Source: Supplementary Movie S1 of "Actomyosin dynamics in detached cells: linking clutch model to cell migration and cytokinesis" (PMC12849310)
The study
The authors prevent Dictyostelium discoideum amoebae from adhering to the surface beneath them (by loss of both talins, by EDTA, or by a Lipidure-coated coverslip) and film the actin and myosin II of the cell cortex, the cell surface and the membrane, with and without drugs.

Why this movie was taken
It is part of the basic description of non-adherent cells. According to the matching figure, it shows a talin A/B null cell expressing GFP-lifeact, which labels actin filaments (shown in grey; brighter means more signal). The cell lies under an agarose block that presses it gently, stopping it drifting and bringing its underside close to the glass. TIRF microscopy shows only the cortex next to the glass. The authors chose strongly polarized cells with a single pseudopod and call that end the anterior; neither end is labelled in the frames. Single panel, 27 frames; the frame interval and scale are not given for this movie, and no clock or scale bar is visible.

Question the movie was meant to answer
How does the cortical actin behave over time in a cell that cannot adhere: does it stay in place or move, and if it moves, where and in which direction?

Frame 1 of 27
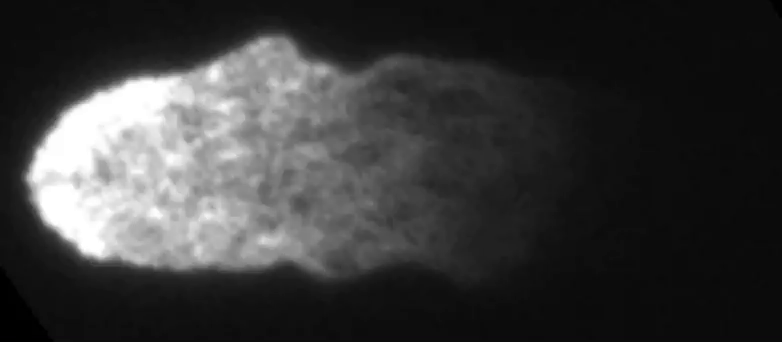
A Dictyostelium amoeba is wrapped in an actin cortex: a thin, crosslinked filament mesh beneath the membrane that constantly polymerizes and disassembles while myosin II contracts it. In other work, Arp2/3-driven assembly builds the pseudopod and myosin II is enriched toward the rear. Talin normally helps couple actin to adhesion proteins in the membrane, so an attached cell can turn actin forces into traction. This cell lacks both talins, so substrate anchorage should no longer hold its cortex in place. The experiment asks whether the mesh then stays put or flows, and which way.

The cell is already strongly polarized. GFP-lifeact saturates in a crescent around one blunt, rounded end, probably the contractile rear: Dictyostelium cells compressed under agar pile up F-actin and myosin II there (PMC4598863). A pseudopod packed with new filaments could look similar, and the direction of any movement should help decide. Ahead of the crescent the cortex is an irregular mesh of brighter patches and strands around darker gaps, which can serve as natural landmarks. The signal fades toward the opposite end, through sparser actin or because the membrane there lifts from the glass, out of TIRF range. Bulges along the flanks suggest an uneven cell surface, but one frame cannot show flow.

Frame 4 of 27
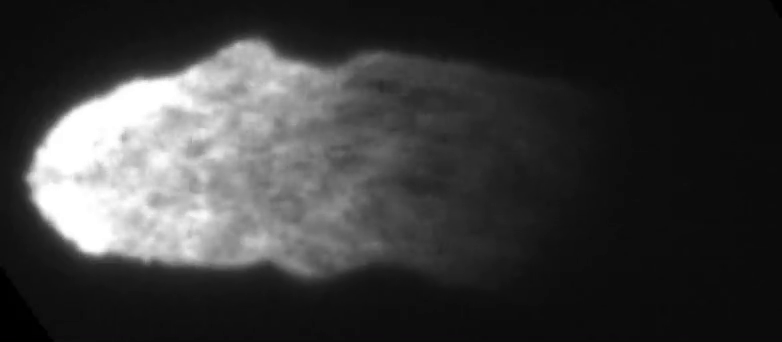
The actin cortex is flowing along the cell toward the bright, rounded end. Individual patches and gaps in the lifeact mesh shift that way from frame to frame, and the bulges and notches on both flanks travel with them, while the bright tip stays put. The whole cell is therefore not simply drifting: mesh and surface folds move relative to that end.

The direction supports the bright crescent being the rear rather than a pseudopod, since actin assembled at a front should flow away from it. The flow is then rearward, and the saturated zone, now slightly broader, fits filaments being delivered and compacted faster than they are dismantled. Myosin II contraction there probably pulls the mesh, with new actin supplied from the dim anterior, though neither is visible here. Lengthwise streaks now appear in that dimmer region, perhaps mesh stretched along the flow or blurred by faster movement.

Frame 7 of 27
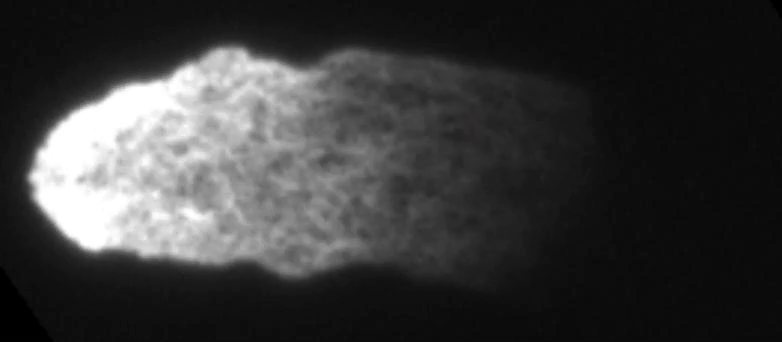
The cortex keeps flowing toward the bright end as a connected sheet. The flank bulges advance together with roughly the same spacing, and a dark gap in the nearby mesh can be followed in the same direction through the interval, while the bright end barely moves. Because landmarks persist, filaments are being carried along rather than simply assembling in successive places, though strands between the gaps also change shape, as expected if the mesh is remodelled in transit.

The saturated cap hardly expands despite this inflow, so disassembly there probably roughly balances delivery, although saturation could hide further accumulation. Freed actin subunits would then diffuse through the cytoplasm to feed new assembly at the anterior. The dim region's streaks give way to a fine mesh, so they were more likely blur than stretched filaments. A faint anterior margin also emerges, from more cortical actin or closer contact with the glass; TIRF alone cannot separate these.

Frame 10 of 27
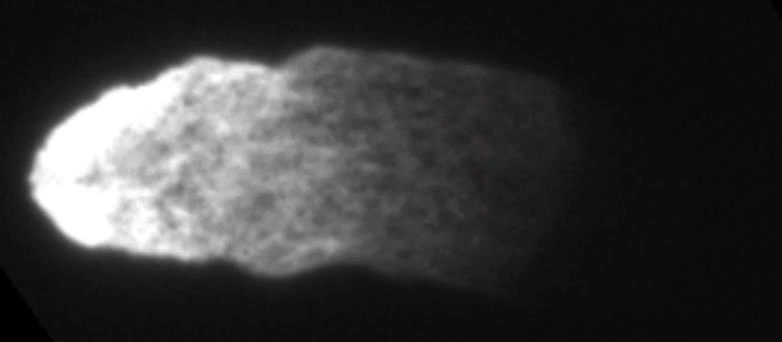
The actin mesh keeps flowing rearward and appears to be compacted as it nears the posterior cap. Dark gaps, the flank bulge and the notch ahead of it all shift by similar amounts, while the posterior tip stays fixed, so the mesh between them must shorten or lose filaments. The bulge also flattens, and lifeact brightens behind the notch. That fits filaments being packed together, probably by myosin II contraction, although more local assembly would look similar.

The cortex now shows a sharper step from dim to bright, which moves rearward with the notch. It may separate sparser, younger mesh from denser, older mesh, though unequal contact with the glass could contribute. The upper part of the faint anterior margin retreats at about the speed of the mesh, so this edge probably belongs to the flowing cortex. Only faint haze lies beyond it: new cortex may be forming there, out of TIRF range, or the front may be withdrawing.

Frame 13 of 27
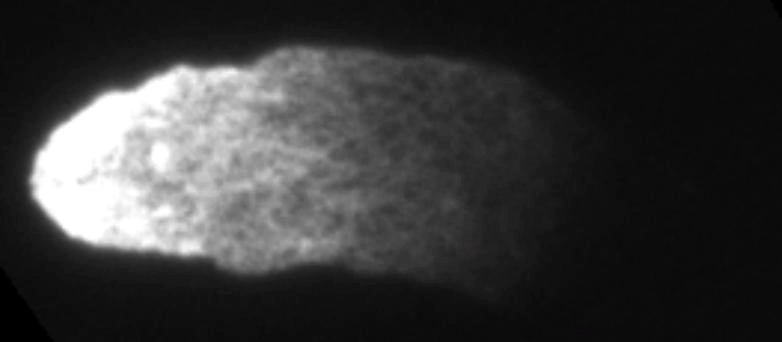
The cortex keeps flowing rearward, and the flow slows toward the tail: the upper notch travels farther than the shoulder behind it, while the posterior tip holds still. This gradient strengthens the case for compaction, because mesh arriving faster than it moves on must shorten, thicken or lose filaments.

Just ahead of the saturated cap, a compact lifeact focus grows out of a modest bright patch, becoming distinct midway through the interval and then saturating. It drifts rearward at roughly the pace of its surroundings, so it is probably attached to the moving cortex. Its rapid, local brightening suggests a burst of actin assembly, perhaps an Arp2/3-driven patch at an endocytic site, though a filament clump or a bit of membrane pressed closer to the glass is also possible.

At the front, the older margin slips rearward while faint cortex emerges beyond it. That favours cortex renewal at the anterior over the withdrawal I considered earlier, unless the front is merely settling into TIRF range.

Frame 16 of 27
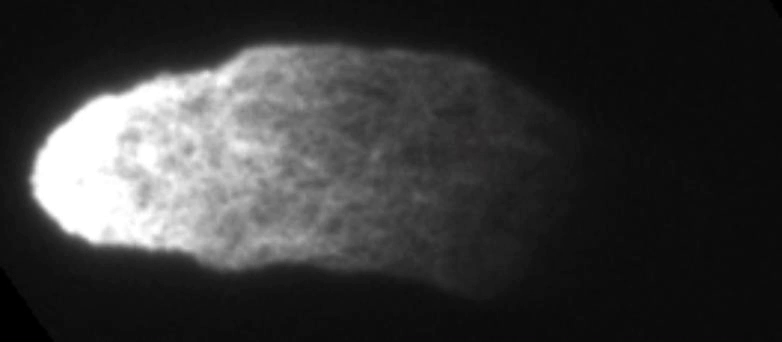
The actin cortex keeps flowing rearward and is still slowing as it goes. The upper notch moves clearly farther than the shoulder behind it, an elongated gap in the anterior mesh moves at least as fast as the notch, and the posterior tip holds still. The mesh between notch and shoulder therefore shortens, and its lifeact rises slightly both along the rim and deeper in, as compaction would produce. The saturated cap also advances: the dimmer wedge that ran along its midline fills in, so its forward edge becomes blunter. Delivery now probably outpaces disassembly at the tail, so the rough balance suggested earlier does not last, although added assembly or closer contact with the glass would look similar.

The bright focus swells briefly, then its outline blurs as it drifts rearward with the mesh. Its core stays saturated while the mesh around it brightens, so the lost contrast does not show that its actin is being dismantled.

At the anterior, fine mesh and a rounded lobe become clearer even as landmarks leave for the rear. That supports cortex renewal there, though closer contact with the glass could contribute.

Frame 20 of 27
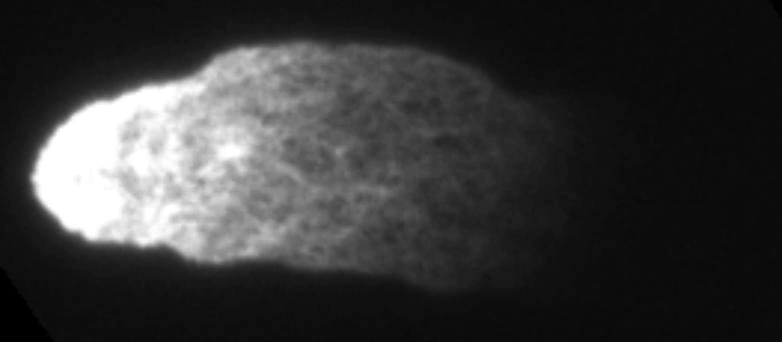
The actin cortex keeps flowing rearward, and its anterior now shows how the flank notches probably arise. As the older rim there slips back, a fainter lobe of cortex appears beyond it; the step between the two becomes a new notch that is itself soon carried rearward. Old cortex leaving while new cortex appears strengthens the case for renewal at the front, though the dim lobe may partly be settling toward the glass.

At the rear, lifeact rises further in the flank cortex between the established notch and the fixed cap, where the mesh also moves more slowly than in the previous interval. Delivery and compaction there probably outpace disassembly, although the cap itself hardly advances elsewhere.

A second, elongated focus brightens at mid-cell over several frames while drifting rearward, somewhat faster than the first. Its bright centre lags well behind the mesh around it, so it is probably gaining actin on its anterior side rather than riding as a finished clump. The first focus is still recognizable, which weakens the idea that these are brief endocytic bursts; longer-lived actin assemblies or close membrane contact remain possible.

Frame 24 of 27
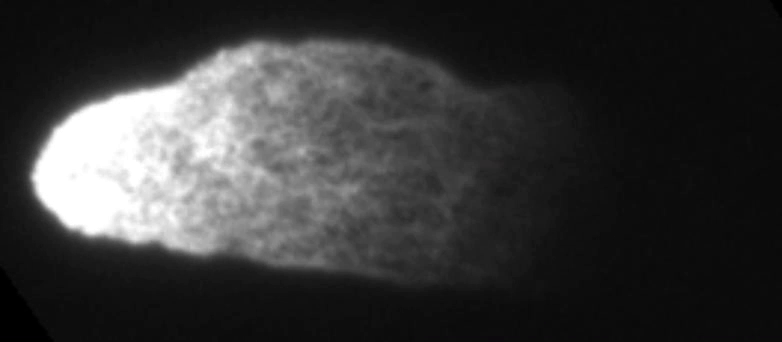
The actin cortex keeps flowing rearward, and after staying nearly level the saturated cap advances again: it spreads forward through formerly mottled mesh and along one flank to the posterior notch, while the tip stays fixed. Delivery to the tail again outpaces removal, probably because incoming filaments are being compacted, though added assembly or closer contact with the glass could also brighten this zone. The first focus loses its outline in this brightening mesh.

The mid-cell focus breaks into smaller patches and strands as it drifts rearward, at nearly the pace of a dark gap just ahead of it. It is therefore probably part of the moving mesh, being remodelled in transit; what formed it remains unclear.

The anterior notch formed earlier travels rearward well ahead of the pace of the posterior one, with the bulge between them persisting, while the opposite flank smooths. The pale lobe ahead of that notch becomes better defined as older cortex leaves, consistent with continued renewal at the front, although settling into TIRF range could contribute.

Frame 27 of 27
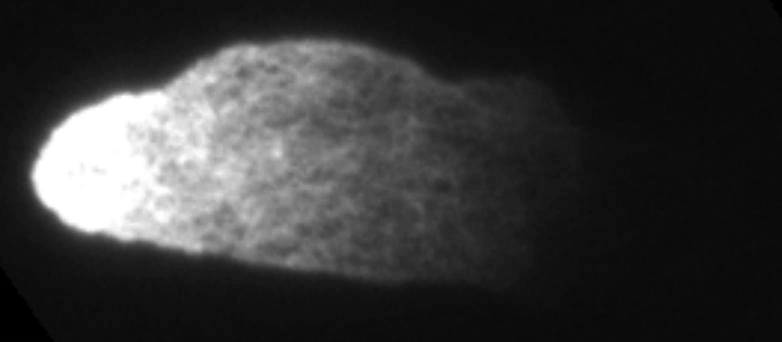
The actin cortex keeps flowing rearward as a connected mesh to the end of the movie. A lifeact punctum brightens at mid-cell while it drifts rearward, a little more slowly than the anterior notch. A dark gap behind it moves more slowly still, the posterior notch slowest of all, and the tip stays fixed. The persistent slowing toward the tail still fits compaction there.

The flank part of the saturated cap shifts back with the posterior notch while the cap's core fills in slightly, so filaments delivered earlier are probably being gathered into the tail, though saturation hides how much.

At the front, the pale lobe brightens as its shoulder slips rearward, yet the faintest margin beyond it moves back much less, which fits continued renewal. The movie's answer is that cortical actin without talin anchorage flows from front to rear; the motor and the recycling of subunits remain inferred.

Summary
In this amoeba, the cortical actin mesh flows continuously from the dim anterior to the bright posterior, while the cell itself hardly advances. The front half of the mesh moves as a nearly uniform sheet, by roughly 2% of the visible cell length per frame. The flow then slows smoothly over the posterior half, to about a third of that just ahead of the cap and almost nothing at the tip, so incoming mesh must be compacted, dismantled or both. Delivery and removal are not always matched: the saturated cap is nearly steady in frames 4–7, fills its midline wedge by frame 16, pauses to frame 20, and spreads forward again by frame 24.

At the front, faint new cortex appears beyond retreating older cortex, most clearly in frames 16–27, so anterior assembly probably resupplies the flow. Myosin II probably pulls the mesh, and freed subunits probably return through the cytoplasm, but neither is visible. With no frame interval or scale, speeds are only relative.

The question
The movie clearly answers whether cortical actin moves and which way: it flows as a connected mesh toward the bright end. The best evidence is the upper flank notch, carried toward the fixed tip (frames 1, 7, 13, 20 and 27), together with dark gaps (frames 4–10) and a punctum (frames 24–27) moving the same way inside the cell. Over the movie, anterior mesh moving at this speed would cover about 40% of the visible cell length, yet the faint front margin stays almost in place.

Calling this rearward is a strong inference, because neither end is labelled. New cortex emerging at the dim end (frames 13–27) supports it, as does other work showing F-actin and myosin II piled up at the rear of compressed Dictyostelium cells (PMC4598863). In the companion myosin II movie, filaments also move toward the myosin-rich end, and in the companion latrunculin movie the travelling notches give way to retraction of the front and rounding. The movie only partly shows where filaments are made and lost, since TIRF misses cortex away from the glass and saturation hides the cap. Earlier work reports that cortical actin in attached, migrating cells does not move relative to the substratum (PMC5636814), but without an attached control this movie cannot itself show that lost adhesion causes the flow.

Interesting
1. The flow slows only over the posterior half, and one stretch of flank mesh becomes about a third shorter while its lifeact rises by about a third (frames 7–20). Compaction explains much of this, but the first brightening (frames 7–10) comes without shortening, so added assembly or closer contact may contribute, and saturation could hide filament loss. I am confident of the slowing, less so of its cause. Unsaturated imaging with flow mapping, photobleaching and myosin II inhibition would separate them.

2. The anterior notch forms at a step between older cortex and a fainter new lobe, then travels rearward (frames 16–27). The front may extend in pulses, leaving flank notches as a record. I am moderately sure for this one notch; other notches may arise differently. Imaging the whole cell in three dimensions with an Arp2/3 or SCAR marker would test it and exclude settling toward the glass.

3. Lifeact foci brighten on the moving mesh (frames 10–24). The first keeps a saturated core for many frames until the brightening mesh around it hides its outline; the second lags the mesh while it brightens, then breaks up. They could be sites of continuing assembly, contracted clumps or membrane pressed to the glass, and they look too long-lived here to favour a single brief burst. I am unsure which. Co-imaging a membrane marker, clathrin, Arp2/3 and myosin II would distinguish them.

